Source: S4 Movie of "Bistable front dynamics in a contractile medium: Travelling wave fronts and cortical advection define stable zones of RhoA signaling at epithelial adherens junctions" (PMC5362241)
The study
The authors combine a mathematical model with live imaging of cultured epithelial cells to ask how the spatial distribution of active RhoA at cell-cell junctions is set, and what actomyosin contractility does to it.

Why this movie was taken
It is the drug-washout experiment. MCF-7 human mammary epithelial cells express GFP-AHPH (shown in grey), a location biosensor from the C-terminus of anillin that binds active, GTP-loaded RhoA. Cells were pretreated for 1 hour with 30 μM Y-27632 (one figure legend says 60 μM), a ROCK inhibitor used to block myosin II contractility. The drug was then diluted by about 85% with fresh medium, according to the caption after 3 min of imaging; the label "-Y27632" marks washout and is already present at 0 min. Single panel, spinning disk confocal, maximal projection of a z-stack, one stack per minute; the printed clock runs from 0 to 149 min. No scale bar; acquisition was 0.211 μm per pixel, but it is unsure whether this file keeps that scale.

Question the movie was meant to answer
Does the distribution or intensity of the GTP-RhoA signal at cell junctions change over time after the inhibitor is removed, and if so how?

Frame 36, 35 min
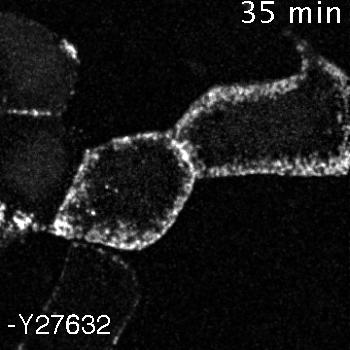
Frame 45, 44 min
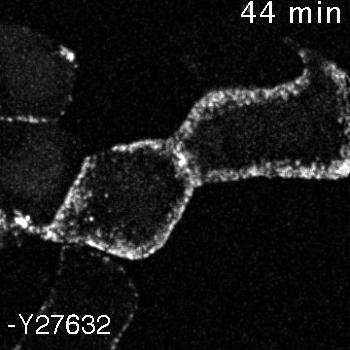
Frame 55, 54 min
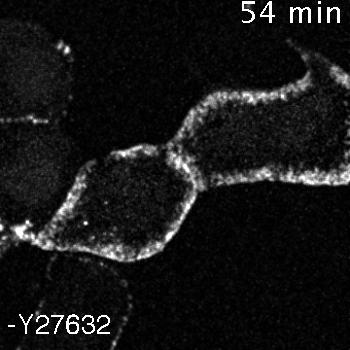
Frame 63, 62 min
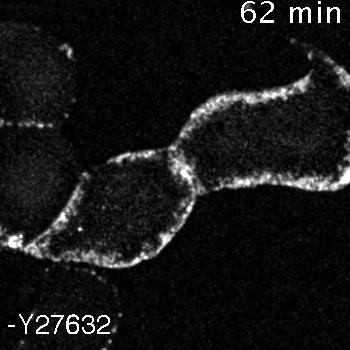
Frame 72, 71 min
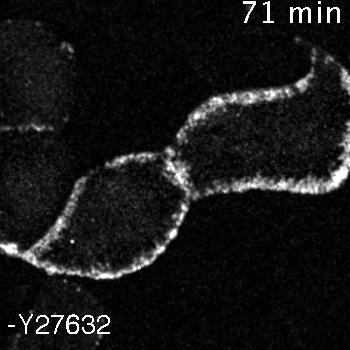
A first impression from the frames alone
The wide RhoA zone seems to narrow from vertices outward, like a front moving along a border. Seen: narrowing often starts at one end of a border. The rounder cell's side thins from its upper corner downward, twice. The bright cells' contact first tapers at its lower end. On the larger cell's lower border, the thin stretch beside the shared vertex lengthens from about 115 to 149 min, while the distal curve stays broad and bright, leaving a width gradient along one membrane. Inference: a confined state may spread from multicellular vertices, where tension or regulators concentrate, by local feedback or cortical flow. A pure drug-washout response should be more uniform within one cell. A progressive change in membrane tilt is the main alternative.

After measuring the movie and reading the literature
RhoA band thins in order along one contact
After a contractility-blocking drug is diluted out, the wide band of active RhoA thins in order along 1 of 4 measured cell borders (the contact between two cells), with a weaker hint on a second border at the same corner; the cause is untested and cell shape change could explain it.

What could not be tested comes first. There is no second washout movie, no membrane marker and no unprojected stack, so neither repetition nor cause can be settled. The third border at the key vertex could not be measured cleanly. The general claim, that the wide RhoA zone narrows from vertices outward, held robustly on 1 of 4 borders tested.

Active RhoA sits in a broad band along two bright MCF-7 cells when the ROCK inhibitor is diluted, and the band narrows over 150 min, as the paper reports. I straightened borders and measured width against position.

On the contact between the bright cells, the lower 40% thins at about 80 min, the middle at about 100 and the upper part at about 120. The order survives changes of threshold, position scale and endpoint placement, and a travelling model beats simultaneous narrowing (p=0.01). Against a vertex rule, the lower part thins all at once and the upper vertex widens and gains signal.

On the larger cell's lower border, the thin stretch grows from about 30 to 73 px between 98 and 146 min. Here the front is marginal: p=0.04 for proximal width, 0.34 for integrated signal, and no support over the full border. Fitted times are not in order, the gradient existed at the start, and a bright wedge stays at the vertex while thinning appears 20-35 px away.

The rounder cell's side shows no ordered spread or double episode. The larger cell's upper border gives a weak slope of opposite sign. Control and drug-addition borders show no front, though the control border thins somewhat by itself.

Thinning on the contact comes with signal loss at its middle, but brightening at its upper end. Steady distal signal argues against bleaching. On the lower border, the boundary passes tracked material, yet distal material drifts away from stationary proximal material, suggesting stretch; tracking correlations are moderate. Looped rims suggest a fold or tilted wall. I therefore infer uneven reshaping as the most likely cause. Feedback spread is possible but unshown.

The nearest paper opened is the source. It measured lines orthogonal to junctions, and its model fronts cross the zone. Fig 7C shows the final gradient without comment. Searches found no report of along-junction order. What remains new is a single-contact lead.

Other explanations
1. Confined state spreading from a vertex by feedback (about 12%). For: contact order; boundary passes tracked material on the lower border. Against: 1 of 4 borders robust; upper vertex gains signal; lower 40% of the contact thins together; lower-border thinning starts off the vertex; upper border slope opposite.
2. Along-border flow or redistribution (about 15%). For: distal drift of about 0.3-0.7 px/min in most lower-border windows at 100-115 min; mid-contact signal falls as the upper vertex rises. Against: several windows give zero or reversed drift; tracking correlations are only 0.55-0.69; total contact signal falls from about 88,000 to 59,000-65,000, so there is net loss.
3. Existing width gradient plus uniform shrinkage (about 10%; serious for the lower border). Against it on the contact: half-times are set per segment and their order does not depend on threshold.
4. Pure compaction across the junction, as in the paper's model (small). Against: in contact segment 5 of 8 from the upper end, peak falls 213 to about 90-108 and mean in-band signal 135 to about 74-87. For it locally: in-band signal rises at the upper end, 82 to about 130.
5. Bleaching, focus, display scaling: unlikely.

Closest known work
PMC5362241 (source; the only paper opened, and the nearest): same movie, whole-zone narrowing after washout and model fronts across the junction. Left as new: the order of narrowing along one contact. Not opened, seen only as search results: PMC5241865 (contractile forces at tricellular contacts; no RhoA-zone narrowing in the opening shown), PMC7380942 (RhoGTPase waves in migrating cells, not at junctions), PMC9209458 (Pak3 and persistent junction contraction).  Eight searches of open titles and abstracts found no report of this; paywalled work was not covered.

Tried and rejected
First drift measurement returned no valid windows, redone. First front test printed nothing, replaced. The contact spread panel failed and was not used. The 0-15 px bin of the lower border mixes in contact and vertex signal and was not used. The rounder cell's lower border, the third border at the key vertex, was not tested, because a bright blob crosses it at about 80-115 min. Endpoints were set by eye; jitter was checked only for the contact. p values are per test, without correction for the nine other tests in a check.

